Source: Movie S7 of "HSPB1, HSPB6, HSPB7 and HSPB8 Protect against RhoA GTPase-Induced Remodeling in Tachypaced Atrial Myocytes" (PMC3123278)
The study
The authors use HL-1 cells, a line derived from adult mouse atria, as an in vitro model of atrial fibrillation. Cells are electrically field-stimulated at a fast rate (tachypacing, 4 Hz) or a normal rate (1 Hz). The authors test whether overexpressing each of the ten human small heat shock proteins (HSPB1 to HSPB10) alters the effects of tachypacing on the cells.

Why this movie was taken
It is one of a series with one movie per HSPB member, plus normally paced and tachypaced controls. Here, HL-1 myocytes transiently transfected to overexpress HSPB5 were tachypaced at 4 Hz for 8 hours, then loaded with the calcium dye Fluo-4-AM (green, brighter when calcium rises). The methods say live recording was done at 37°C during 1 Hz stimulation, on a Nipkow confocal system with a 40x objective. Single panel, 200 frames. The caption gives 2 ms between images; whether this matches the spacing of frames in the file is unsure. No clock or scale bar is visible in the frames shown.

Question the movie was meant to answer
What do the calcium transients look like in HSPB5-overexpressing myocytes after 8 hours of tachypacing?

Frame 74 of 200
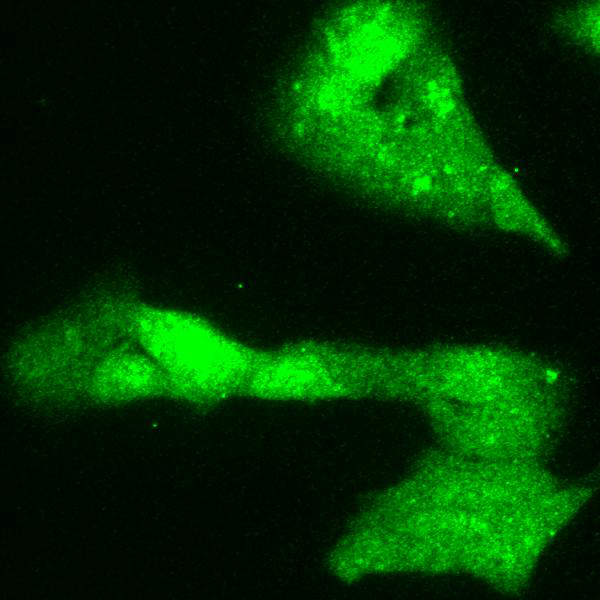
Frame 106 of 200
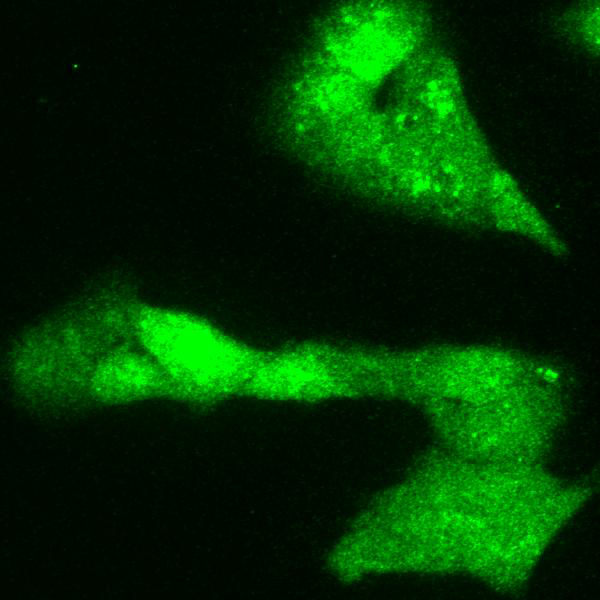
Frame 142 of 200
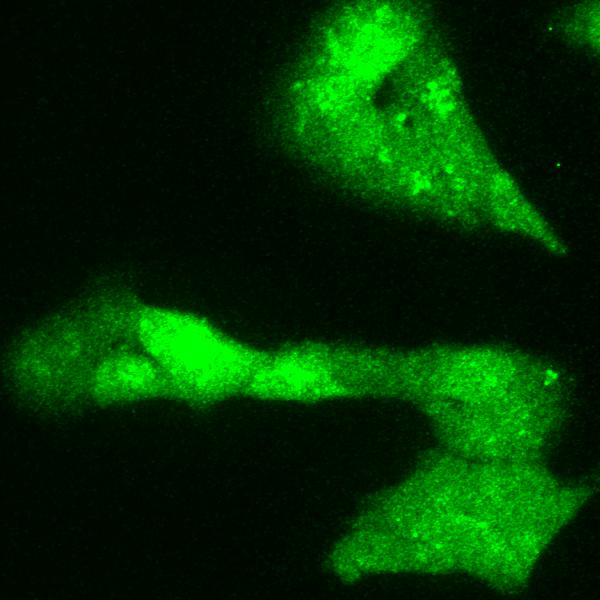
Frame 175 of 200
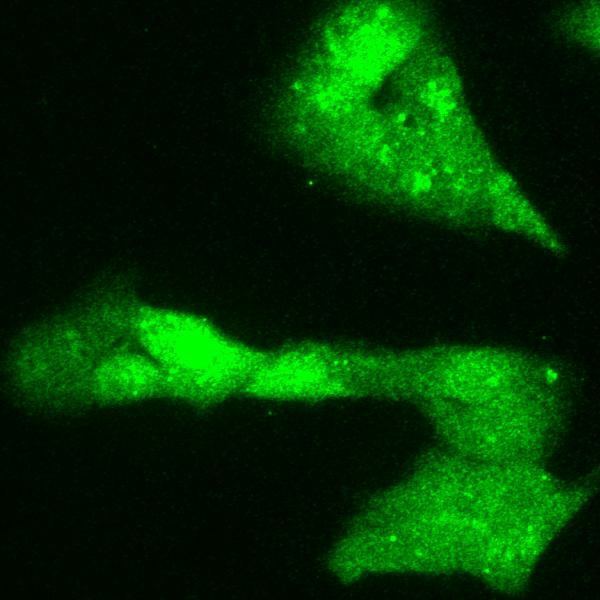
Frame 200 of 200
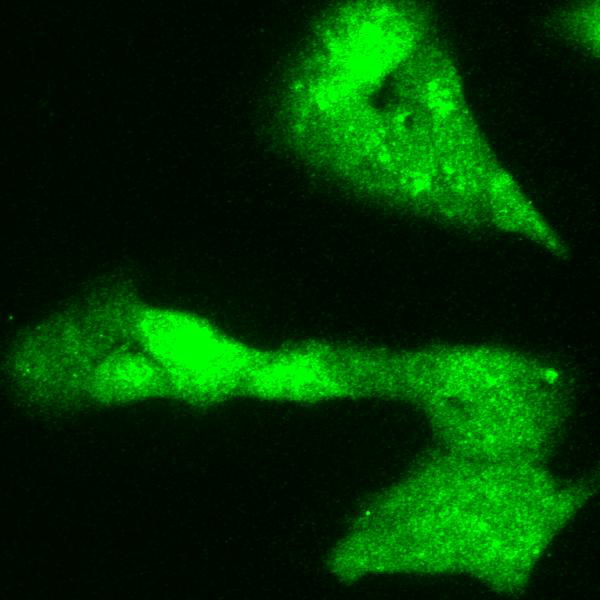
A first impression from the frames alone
A slow responder fires twice, four beats apart, each time about three frames after the paced beat. By the notes' measurements, Fluo-4 in this cell starts to rise at about frames 59 and 179. It gains a fifth to a quarter over roughly six frames, then sinks slowly across the skipped beats. Both onsets come about three frames after the lobe's beats at 56 and 176. That shared phase was not used to weigh the two explanations in the notes, and it favours a stimulus-coupled 4:1 response over a free-running spontaneous rhythm. With only two events, a chance match is still possible (roughly one in ten if a free-running rhythm could land within a frame either side of that phase). If 30 frames is one second, the lag is about 0.1 s. That would suit a calcium wave that starts out of view and reaches the visible corner late, or delayed release from a store that needs several beats to reload. In other work, slow SERCA uptake and refractory ryanodine receptors can make a myocyte skip beats.

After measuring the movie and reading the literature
One heart cell flares twice, skipping most beats
In a dish paced about once a second, one heart-derived cell at the frame edge shows two slow calcium surges four beats apart, each starting about three frames after a beat; two events cannot tell a response to the pacing from a slow rhythm of its own.

What would settle this comes first: whether the surges keep their phase over many beats, or persist with pacing off. Neither test can be run on this file. With two events in one partly visible cell, stimulus coupling cannot be told from an independent slow rhythm.

The events themselves are real. The cell in the top right corner brightens by 26% and 31%, starting at frames 57.6 and 178.4, rises over 4-6 frames and sinks for seconds. Flicker, motion and saturation do not explain this. A lobe of the lower cell rises every 30 frames and serves as clock; four of the five other movies opened share that period. Whole-corner onsets follow a lobe beat by 2.8 and 2.9 frames, 2 of 2, though the corner's outer edge gives unequal lags of about 0 and 4. Responses are absent at 4 of 4 skipped beats tested, and a response a quarter of the lobe's size would have been found.

For coupling: the matched lag has roughly a 7-10% chance under free running, before allowing for selection. Against fixed 4:1: the movie opens on a decline like that after each event. An equal-size earlier event would have begun near frame -20, and onsets at exact two-, three- or four-beat spacing all fit worse (P=0.016 each, the limit of 60 draws). But an earlier event about twice as large rescues four beats, and a modestly larger one would rescue three (inference). So this evidence is conditional.

For a free rhythm: one small region in the same movie rises once, about 10 frames after a beat, and one cell in the HSPB4 movie cycles at 73-84 frames. Against that comparison, the latter rises several times more slowly and its movie's pacing clock is weak. I put free rhythm at 45%, variable skipping at 35%, fixed 4:1 at 15%.

The paper's calcium figures (1, 3, 6, S1) show only one-per-beat traces, and the text does not mention skipping cells. Irregular, prolonged release after tachypacing HL-1 cells is known (PMC9849166), as are irregular responses under field stimulation (PMC3596315). What is left as new is the timing in a single cell. Mechanism, and any role of HSPB5 or tachypacing, are untested. Recording the whole cell for 30 s or more, with pacing stopped midway, would decide.

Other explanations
1. Beat-triggered release with a variable number of skipped beats (about 35%). FOR: 2 of 2 onsets 2.8-2.9 frames after a beat; a prior onset at -32 (3:1) costs only delta-chi2 5, and by the fitted decay (tau 47) would fit if that event was about 1.3 times larger (inference). AGAINST: with equal sizes 3:1 also has P=0.016; the corner edge lags differ between events; off-phase slow rises exist nearby.
2. Fixed 4:1 locking as proposed (about 15%). FOR: interval 120.8 against 120.7 for the lobe. AGAINST: misfits the opening frames unless the earlier event was about twice as large or more, whereas the two visible ones differ little (26% and 31%).
3. Wave starting out of view (compatible with any of these). Border blocks tend to rise last, opposite to a wave entering the frame, but 14-pixel blocks scatter by several frames; undecided.
4. Artefact (under 3%): flicker, motion and saturation rejected.
5. A non-myocyte or damaged cell: cannot be tested; counted within the leading explanation.

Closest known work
Nearest: PMC9849166 (opened, passages). HL-1 cells tachypaced at 10 Hz for 6 h, fluo-4 confocal. Same: irregular, varying, prolonged calcium release, with a raised percentage of irregular transients after tachypacing. Differs: measured as autorhythmic activity, no phase against a stimulus.
PMC3596315 (opened, passages). Field-stimulated fluo-4 HL-1 cultures. Same: uniform, alternating (two or three values) and irregular responses, 41% irregular at 0.75 s intervals without LDL. Differs: not tachypaced; no 4 s events in the passages read.
PMC3930634 (opened, passages). Mouse pulmonary vein sleeve cells, some unpaced or partially paced, neighbours differing. Differs: the unpaced ones there are fast (>1.5 Hz); low spontaneous rates were well entrained.
PMC3563653 (not opened, abstract): model of RyR2 refractoriness and alternans.
What is left as new: only the timing in 1 cell, two slow releases four beats apart with a similar lag.

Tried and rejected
First trace script had an empty background mask (all NaN, void), redone in a check. Paced steps at skipped beats: none, and injected steps are recovered. Wave direction across the corner: no consistent answer. Comparable delays elsewhere: 5th-95th percentile half-rise lags span 0.7 frames in S1 and 0.9 in S8, but reach +2.2 (95th) and +2.9 (99th) in S2, so late slow upstrokes occur in tachypaced control cells that still follow each beat; S5 was too noisy. The first S6 clock used blocks chosen for 30-frame power, which is circular; the held-out test in a check gives only moderate support. The earlier claim that the opening decline argues strongly against 4:1 was narrowed, because it depends on equal event sizes. Literature searches found no exact match.

